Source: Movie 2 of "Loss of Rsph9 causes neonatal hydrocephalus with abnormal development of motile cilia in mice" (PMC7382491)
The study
The authors made mice lacking Rsph9 by CRISPR-Cas9. RSPH9 is a protein of the radial spoke head, a part of the internal skeleton of motile cilia. They examine brain development, cerebrospinal fluid flow and the motile cilia of ependymal cells, which line the brain ventricles.

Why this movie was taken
It is one of a set of high-speed recordings of ependymal cilia from wild-type and knockout mice, seen from the side or from the top. This one is the side view in a postnatal day 7 Rsph9-/- mouse; a separate movie shows the wild-type side view. The tissue is a live 200 µm brain slice including the ventromedial wall of the lateral ventricle, filmed with a 40x objective. The image is a single greyscale panel; no fluorescent marker is described. Captured at 380 frames per second (about 2.6 ms per frame) and played back at 18 frames per second; sideways drift was corrected by image registration. No clock is printed. Scale bar 5 µm.

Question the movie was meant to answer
How do the bundles of ependymal cilia move, seen from the side, in a mouse without Rsph9?

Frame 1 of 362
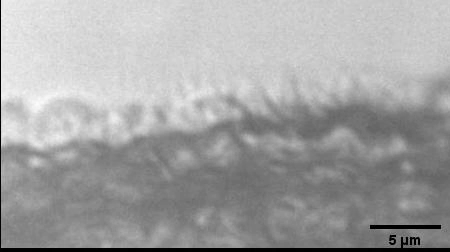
The ependymal cells here form a single-layered lining between the brain tissue, the darker mass below, and the fluid-filled ventricular space above. Each mature cell grows a tuft of motile cilia from its apical surface. In a normal 9+2 cilium, dynein arms slide neighbouring microtubule doublets, and radial spokes carry mechanical signals between the central pair and the doublets. That control keeps dynein activity switching between opposite sides, so the cilium sweeps back and forth in roughly one plane and pushes cerebrospinal fluid in one direction. RSPH9 belongs to the spoke head, the part facing the central pair. In other motile cilia, spoke-head loss can leave the motors working but turn the planar beat into rotation, or weaken it; this movie tests what happens in the ependyma.

At postnatal day 7, when ciliation is still under way, this Rsph9-/- wall does bear cilia: fine, slanted processes rise a few micrometres from the apical border, clearest along the raised stretch of the wall, so losing RSPH9 has not prevented ciliary growth. Beside them, a rounded protrusion about 4–5 µm wide is probably a membrane bleb from a cell stressed by slicing. A single frame cannot show whether the cilia are beating, or in what pattern.

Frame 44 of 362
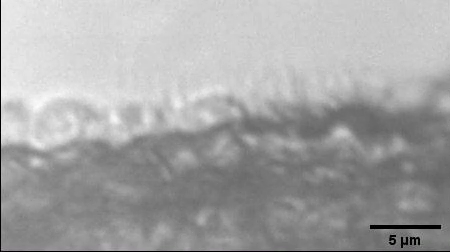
The mutant cilia are motile: the tufts keep rearranging on the raised stretch of wall while the apical border beneath them stays put, so dynein-driven sliding still bends these axonemes without RSPH9. Individual shafts can be followed for short runs, and they sway both ways along the wall. One on the crest drifts about 0.9 µm away from the bleb-like protrusion over roughly 24 ms; near the end another there moves about 0.8 µm toward it, while a shaft lower on the slope slides about 1.4 µm toward the crest. The tufts make no common sweep to one side.

One dark, upright shaft near the top of the slope shifts by less than about 0.5 µm throughout, so it is probably a nearly still cilium. Others sharpen and fade, which would fit movement through the focal plane, as in rotation, but overlap could look the same.

The motion jumps about every twelve frames, probably because frames are missing, so 113 ms is a minimum.

The protrusion keeps both its outline and a faint inner ring; cilia beating across it probably cause the small brightness changes.

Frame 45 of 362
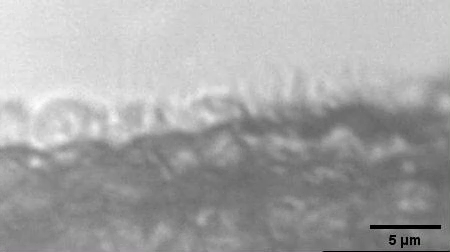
The mutant cilia change more in this step than in an ordinary 2.6 ms interval: the rearrangement is as large as about four normal steps. Frames are probably missing here, so perhaps 11 ms passed rather than 2.6 ms. On the raised stretch of wall, the hazy tuft now shows several distinct shafts, and the long-lived upright one near the top of the slope becomes thicker and darker, while the apical border below holds its shape. Active, dynein-driven bending explains such change, but an unseen part of the beat lies between the two frames, so the step gives neither a speed nor a path. Rotation through the focal plane and overlap between neighbours both remain possible.

The rounded protrusion keeps its outline, yet bright patches near its base and flank strengthen. Even over 11 ms, drifting contents would probably move little, so cilia passing in front of or behind it are the likelier cause, although its faint inner pattern is still recognisable.

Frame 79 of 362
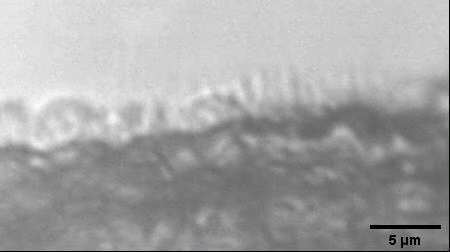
Ciliary beating continues in the Rsph9-/- ependyma over at least 89 ms, as a modest side-to-side sway that is not in step along the wall. Near the top of the slope a shaft, probably the long-lived upright one, slides about 1 µm toward the bleb-like protrusion within 24 ms and blurs; an upright shaft is back in its place after the next jump in the recording. Later, a shaft low on the slope moves about 1 µm the other way, toward the crest, in roughly 21 ms. The mutant axonemes therefore still bend in both directions.

A comb of shafts sharpens over the crest at about 18 ms and then blurs, while upright shafts resolve further down the slope at the end, when those over the crest are hazy. Neighbouring tufts may be out of step, or a phase delay may pass along the wall, but the missing frames break the sequence. Repeated blurring is compatible with an additional rotational component or planar beating oblique to the view. The apical border and bleb outline hold steady, so the motion belongs to the cilia.

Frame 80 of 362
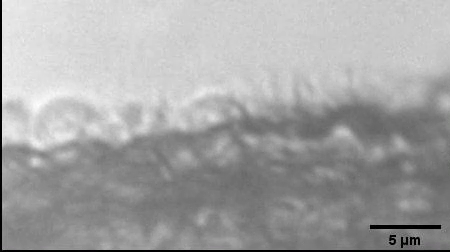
The Rsph9-/- cilia rearrange strongly across one of the recording's jumps, while the wall itself does not move. The change equals about five normal steps, so perhaps 14 ms rather than 2.6 ms separates the two frames. Near the crest, a few thin, upright shafts become distinct, while those lower on the slope lose contrast. This reverses the previous pattern and supports beating that is locally out of step, but with the intervening movement missing it cannot show a wave's direction, or separate rotation from oblique planar beating.

As the slope shafts fade, a second rounded outline, roughly 4 µm wide, stands out at the foot of the raised stretch. It has been present since the first frame, so it is a lasting structure, probably another membrane bleb, and the cilia in front of it change how clearly its edge shows. In the first protrusion, patches near the base brighten while the dome and faint inner ring persist, again favouring cilia passing across it over transport of its contents.

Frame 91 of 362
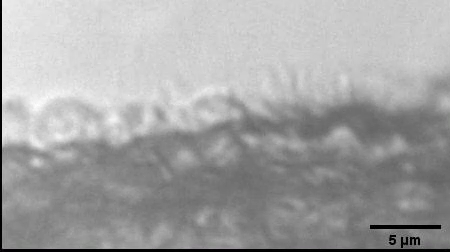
The Rsph9-/- cilia can be followed here without a break for about 29 ms, and neighbouring tufts become distinct at different times. Cilia over the crest and upper slope resolve into a comb within about 5–10 ms; several sway away from the protrusions as they do so and slow almost to a halt by about 15 ms, which looks like the end of a small stroke. Short, slightly slanted shafts between the two protrusions are clearest at about 13–18 ms and then soften. That order fits a phase lag along the wall, but one sequence does not establish a metachronal wave.

The sway is small, well under a micrometre, and shafts also gain and lose contrast as they move, so a rotational component or oblique planar beating remains possible.

The second rounded outline persists throughout, as a stable bleb-like protrusion should and a single beating cilium would not. Within the first protrusion the faint inner ring and dome hold too, with only small brightness changes, probably from cilia crossing it.

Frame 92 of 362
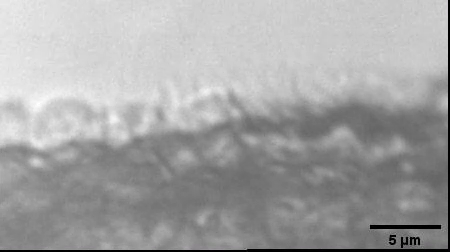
The Rsph9-/- cilia again change out of step across a jump in the recording that equals about four normal steps, so perhaps 12 ms passed. Crest shafts that stood out a moment ago lose contrast, while a dark, slanted shaft sharpens on the crest-facing flank of the second rounded protrusion and a short, upright one emerges beside the first. The apical border keeps its place, so the axonemes are moving on a wall that is essentially still. The slanted shaft shows that some mutant cilia tilt visibly, but because the intervening movement is missing I cannot tell whether it swept into this position or came into focus there.

The shaft lies along the second protrusion's lasting edge, so a cilium is probably crossing a stable bleb-like surface there. In the first protrusion the faint inner ring and the dome persist.

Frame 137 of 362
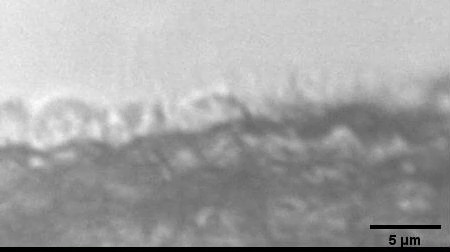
The Rsph9-/- cilia keep beating for at least 118 ms, so motility without RSPH9 is sustained rather than a brief twitch, and opposite strokes are now clear. On the slope beside the second protrusion, shafts move about 1 µm away from it over roughly 26 ms. Later, shafts in the same stretch sway back toward it by about the same distance, also over roughly 26 ms, and come to lean that way. A dark tip crossing above the protrusion travels nearly 2 µm in this second phase, the farthest excursion I see. If each is one stroke, a full cycle would last about 50 ms, near 20 Hz or slower, but jumps in the recording separate them and the rate is a guess.

Crest cilia shift less and mostly sharpen and blur. Strokes that are small and similar in both directions would probably stir the fluid more than drive it along the wall, though flow is not visible here.

The slanted shaft beside the second protrusion loses its projecting tip within about 5 ms while the arch persists, as expected of a cilium crossing a stable edge.

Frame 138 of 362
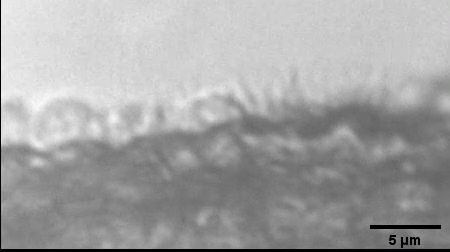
The Rsph9-/- cilia just down the slope from the crest, beside the second protrusion, go from a haze to a row of separate shafts across a jump in the recording. The change equals about five normal steps, so perhaps 13 ms passed and the row did not necessarily resolve abruptly. Shafts nearest the protrusion tilt modestly toward it, while the next ones stand almost upright. The long-lived upright shaft near the top of the slope is distinct before and after, and crest tips remain faint.

The differing tilts suggest cilia caught at different points in their beat, or bases that are not yet uniformly aligned at P7. Neighbouring regions sometimes sharpen together and sometimes alternate, so their phase relationship does not look like a fixed lag along the wall, although a single broken step cannot exclude a metachronal wave.

Both protrusions keep their domes, and the first keeps its inner ring, again favouring bleb-like structures overlain by moving cilia.

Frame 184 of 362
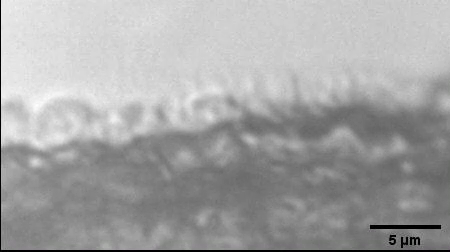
The Rsph9-/- cilia go on swaying in both directions for at least another 113 ms, until the recording restarts. The shafts that leaned toward the second protrusion straighten over about 10 ms, their tips moving away from it, which is a return stroke seen directly. At about 39 ms the crest bears a comb of near-upright shafts, and the slope shafts then drift back toward the protrusion as the comb turns to haze by about 61 ms. Around 85–100 ms several slope shafts tilt together toward the protrusion again. Short-lived local alignment therefore occurs, but each sway covers only a fraction of a micrometre to about one.

Shafts fade as they move, so rotation seen edge-on, with part of the path out of focus, could accompany the sway.

The last three frames are the opening frames shown again, so the upright crest shafts at the very end do not follow from the beat just before. Both protrusions keep their outlines.

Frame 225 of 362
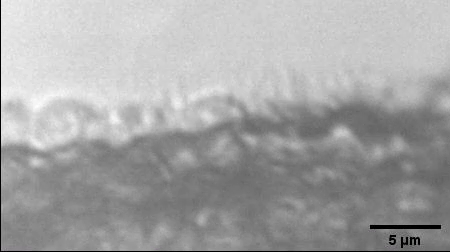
The Rsph9-/- cilia show no new beating in this stretch: the clip has restarted and repeats its opening 44 frames. The sequence again has individual shafts swaying both ways along the wall, with a crest shaft drifting away from the protrusions and another later moving toward them, while a shaft above the second protrusion slides more than a micrometre toward the crest.

The fading and sharpening of crest shafts comes with this small lateral movement, so it is not only a focus change, although rotation with part of its path out of plane could still contribute. Brightness inside the first protrusion varies slightly over its persistent inner ring. Because frames are missing at intervals within this stretch, similar-looking moments tens of milliseconds apart could be separated by several unseen strokes and do not give a beat rate.

The second arch holds its form throughout, supporting a lasting protrusion intermittently overlain by cilia.

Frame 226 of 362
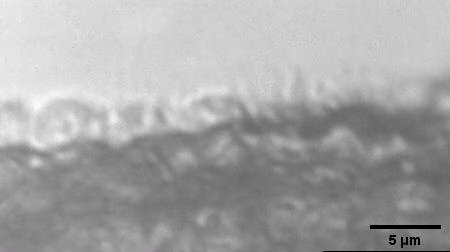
The Rsph9-/- cilia repeat the same step seen between frames 44 and 45, because the clip is still replaying its first pass. On the crest and upper slope, one near-upright shaft becomes darker and more distinct while its neighbours stay faint, and a short shaft between the two protrusions sharpens. The apical border holds its contour, so these are changes in the cilia.

This is one of the points where the recording jumps by about four normal steps, so perhaps 11 ms passed and the size of the change does not mean unusually fast bending. It cannot show whether a shaft swept into view or rotated into focus.

Within the first protrusion, the base and crest-facing flank brighten under an unchanged dome and over a persistent inner pattern. Cilia crossing the protrusion could probably do this.

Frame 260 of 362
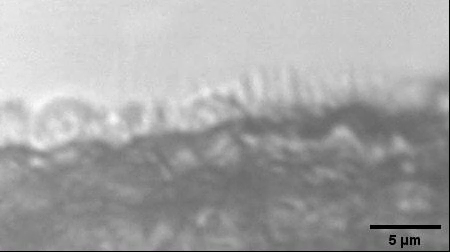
The Rsph9-/- cilia repeat the stretch from frames 45 to 79, so this is the same beating seen again. Its small opposite movements are real: shafts at the crest and upper slope slide about a micrometre toward the second protrusion early on, and a shaft above that protrusion later slides about as far toward the crest. These mutant axonemes therefore bend both ways, though not all together.

Distinct phases turn up at different places along the wall, with crest shafts resolving by about 16 ms and an upright comb reaching the protrusion's edge at the end. Sharpening thus seems to shift downslope, but jumps where frames are missing interrupt the sequence and could mimic a travelling wave. A rotating cilium seen edge-on would also move both ways, so this view cannot say whether the sway is flat or part of a circle.

The arch of the second protrusion is crossed by short slanted strokes as the comb sharpens beside it, while its underlying outline and the first dome persist.

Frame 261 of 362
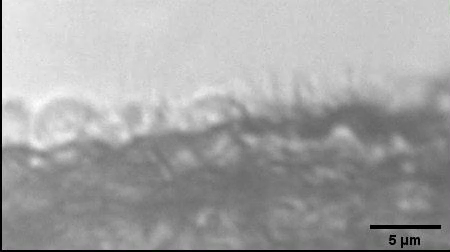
The Rsph9-/- cilia just down the slope from the crest lose their orderly comb here, a repeat of the step between frames 79 and 80. The near-upright shafts beside the second protrusion become fainter, uneven tips, while a few slender shafts closer to the crest stay distinct. This is the largest of the recording's jumps, equal to about five normal steps, so perhaps 14 ms passed and the comb may have dispersed gradually as its cilia moved out of focus, bent or overlapped differently. The step gives no stroke direction, and rotation and oblique planar beating both remain possible.

The second protrusion's arch looks smooth again as the cilia in front of it fade. Its outline has persisted all along, which supports a stable bleb-like surface crossed by cilia. In the first protrusion, basal patches brighten over the same inner pattern under a steady dome.

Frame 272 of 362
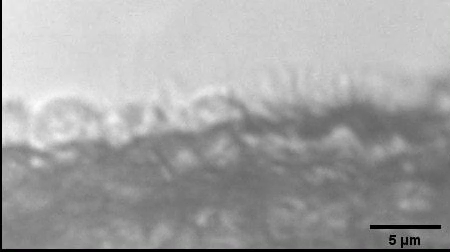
The Rsph9-/- cilia show the same unbroken 29 ms as frames 80 to 91, replayed, so the matching order is not a second occurrence and does not strengthen the case for a phase lag. Within it, shafts over the crest and upper slope form a near-upright comb by about 5–10 ms while swaying away from the protrusions, then slow. Short, slanted shafts between the two protrusions become distinct at about 13–18 ms and soften.

The crest sway decelerates within about 15 ms without completing a back-and-forth cycle in this run, so the beat is probably slower than about 30 Hz, but a single short run cannot fix the rate. Whether the tufts are coupled through the fluid also stays open, since one ordered sequence could arise by chance.

The first protrusion's dome and inner ring, and the second's arch, persist under the moving cilia. The movement is small, and a rotational component cannot be excluded.

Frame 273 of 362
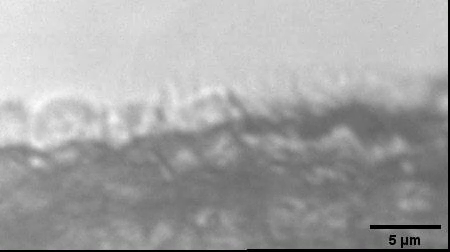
The Rsph9-/- cilia again move out of step, in a replay of frames 91 to 92. Shafts over the crest and upper slope fade into haze, while a dark, slanted shaft sharpens on the crest-facing flank of the second protrusion and upright shafts become clearer between the protrusions and beside the first. The recording jumps here by about four normal steps, so perhaps 12 ms passed. The apical border stays in place, and both domes and the first protrusion's inner ring persist.

The match lies exactly 181 frames back, half of this 362-frame movie, as it has since frame 182: the clip plays one recording twice. That leaves 181 captured frames, nominally about 476 ms of beating, and somewhat more real time if frames are missing at the jumps. Local asynchrony rests on that single pass. Side-to-side sway is visible in it; whether each path is flat or rotational is not.

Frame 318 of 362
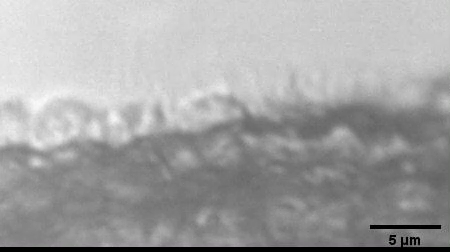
The Rsph9-/- cilia go through the same changes as between frames 92 and 137, because the recording is being replayed. The main event is the pair of opposite sways on the slope: its shafts first move about 1 µm away from the second protrusion over roughly 26 ms, and later back toward it over a similar time. The tufts therefore rock from side to side, with no stroke that is obviously stronger than the other. Jumps in the recording lie between the two, so unseen strokes could separate them.

Crest shafts shift less, darkening and blurring in place. The long-lived shaft near the top of the slope stays close to its position for most of this stretch, which would fit a nearly immotile cilium.

The dark line on the crest-facing flank of the second protrusion loses its projecting tip within about 5 ms, while its lower part persists as the edge of the arch. A beating cilium probably overlay a stable membrane edge there. The apical border keeps its form, so the movement remains in the cilia.

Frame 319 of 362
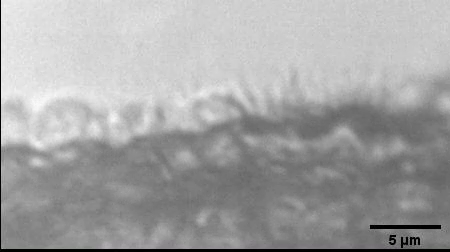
The Rsph9-/- cilia just down the slope from the crest resolve from haze into a row of separate shafts, a replay of frames 137 to 138 across one of the recording's jumps. The change equals about five normal steps, so perhaps 13 ms passed. Shafts nearest the second protrusion lean toward it, while their neighbours toward the crest stand nearly upright. Because this is the same moment shown again, it is not a second instance of the shared lean.

One dark, upright shaft near the top of the slope is distinct before and after. It has held nearly the same place through most of the recording, leaving it only briefly, so it is probably a cilium that barely moves rather than one caught at a slow point of its beat. Motile and nearly still cilia may therefore stand side by side on this wall.

The first protrusion's dome and inner ring and the second's arch persist, again fitting cilia crossing stable surfaces.

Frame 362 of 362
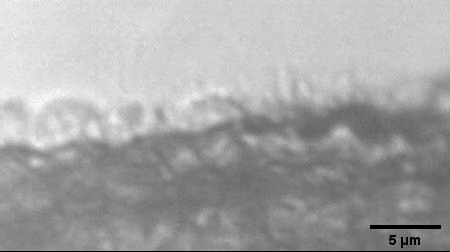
The Rsph9-/- cilia end the clip with the same beating as frames 138 to 181, so the recording stops without the cilia stopping. The leaning slope shafts first straighten and move away from the second protrusion within about 10 ms. A near-upright comb over the crest by about 37 ms turns to haze by about 58 ms as slope shafts drift back, and a lean toward the protrusion recurs at about 76–95 ms before tall upright shafts appear at the end. These are opposite strokes, but each is short, a fraction of a micrometre to about one, and neither direction clearly dominates.

The first protrusion holds its dome and inner ring, and the second its arch, under the passing cilia.

Without RSPH9 these cilia remain motile, rock gently from side to side and are locally out of step. This view does not show whether each path is flat or rotational, and the jumps in the recording leave the frequency uncertain.

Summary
Ependymal cells bend their cilia by dynein-driven sliding of microtubule doublets. In normal 9+2 cilia, radial spokes and the central pair help keep that bending in a directional, roughly planar beat. At P7 this Rsph9-/- wall bears cilia, and they are motile: shafts sway along the wall in both directions while the apical border stays put. Most followed shafts shift only about 0.3 µm in a short run, the largest nearly 2 µm. On the slope, shafts move about 1 µm away from the second rounded protrusion over roughly 26 ms (frames 103–113) and later back toward it (frames 126–136). Neighbouring tufts are often out of step, and shared lean is brief (frames 138–142). Two bleb-like protrusions persist unchanged under the moving cilia. Frames 182–362 replay frames 1–181, so the clip shows nominally 476 ms of beating. The motion also jumps about every twelve frames, as if a few frames were missing each time; steps such as 44–45, 79–80, 91–92 and 137–138 fall on these jumps and probably span 10–14 ms.

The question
Seen from the side, cilia without RSPH9 rock gently from side to side, with small strokes of similar size in both directions. In the wild-type side view, cilia reach about 5 µm above the wall rather than about 3 µm, curve over, and sweep quickly along it; shafts followed in the same way shift about 1 µm per run and up to 2.8 µm. The mutant amplitude is therefore reduced, with one recording of each genotype. Shafts fade as they sway, so rotation with part of the path out of focus fits, but this view cannot separate it from oblique planar beating; the authors describe disorderly rotation in the mutant top view. In Rsph4a mutant mice, ependymal cilia also show irregular motion, including rotation and waves [PMC7147805]. Mutant rhythm is less regular than wild-type here, probably below about 20 Hz, but the missing frames prevent a firm frequency. Flow is not visible.

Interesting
First, mutant cilia reach about 3 µm above the wall, against about 5 µm in the wild-type movie of the same age. They may be shorter, less mature, or tilted out of plane; ciliation spreads across the ventricle wall over the first postnatal weeks [PMC5718522], so position matters. Confidence in short cilia is low; measure axoneme length by acetylated-tubulin staining or scanning electron microscopy in littermates at matched positions.

Second, one dark, upright shaft near the top of the slope holds its place for most of the recording, with brief departures, while its neighbours sway. It may be a nearly immotile cilium, which would suggest that spoke-head loss affects cilia unequally. Confidence is low to moderate, since several cilia could overlap there. Gapless recording and tracking of single cilia would test it.

Third, two dome-like protrusions sit among the cilia. They are persistent structures, with confidence high; their identity is less certain. Rounded bulges also appear at the wall in the wild-type side view, so slicing stress or normal immature surfaces are likelier causes than RSPH9 loss. Membrane dye, viability staining and perfusion-fixed, unsliced walls of both genotypes would separate these.

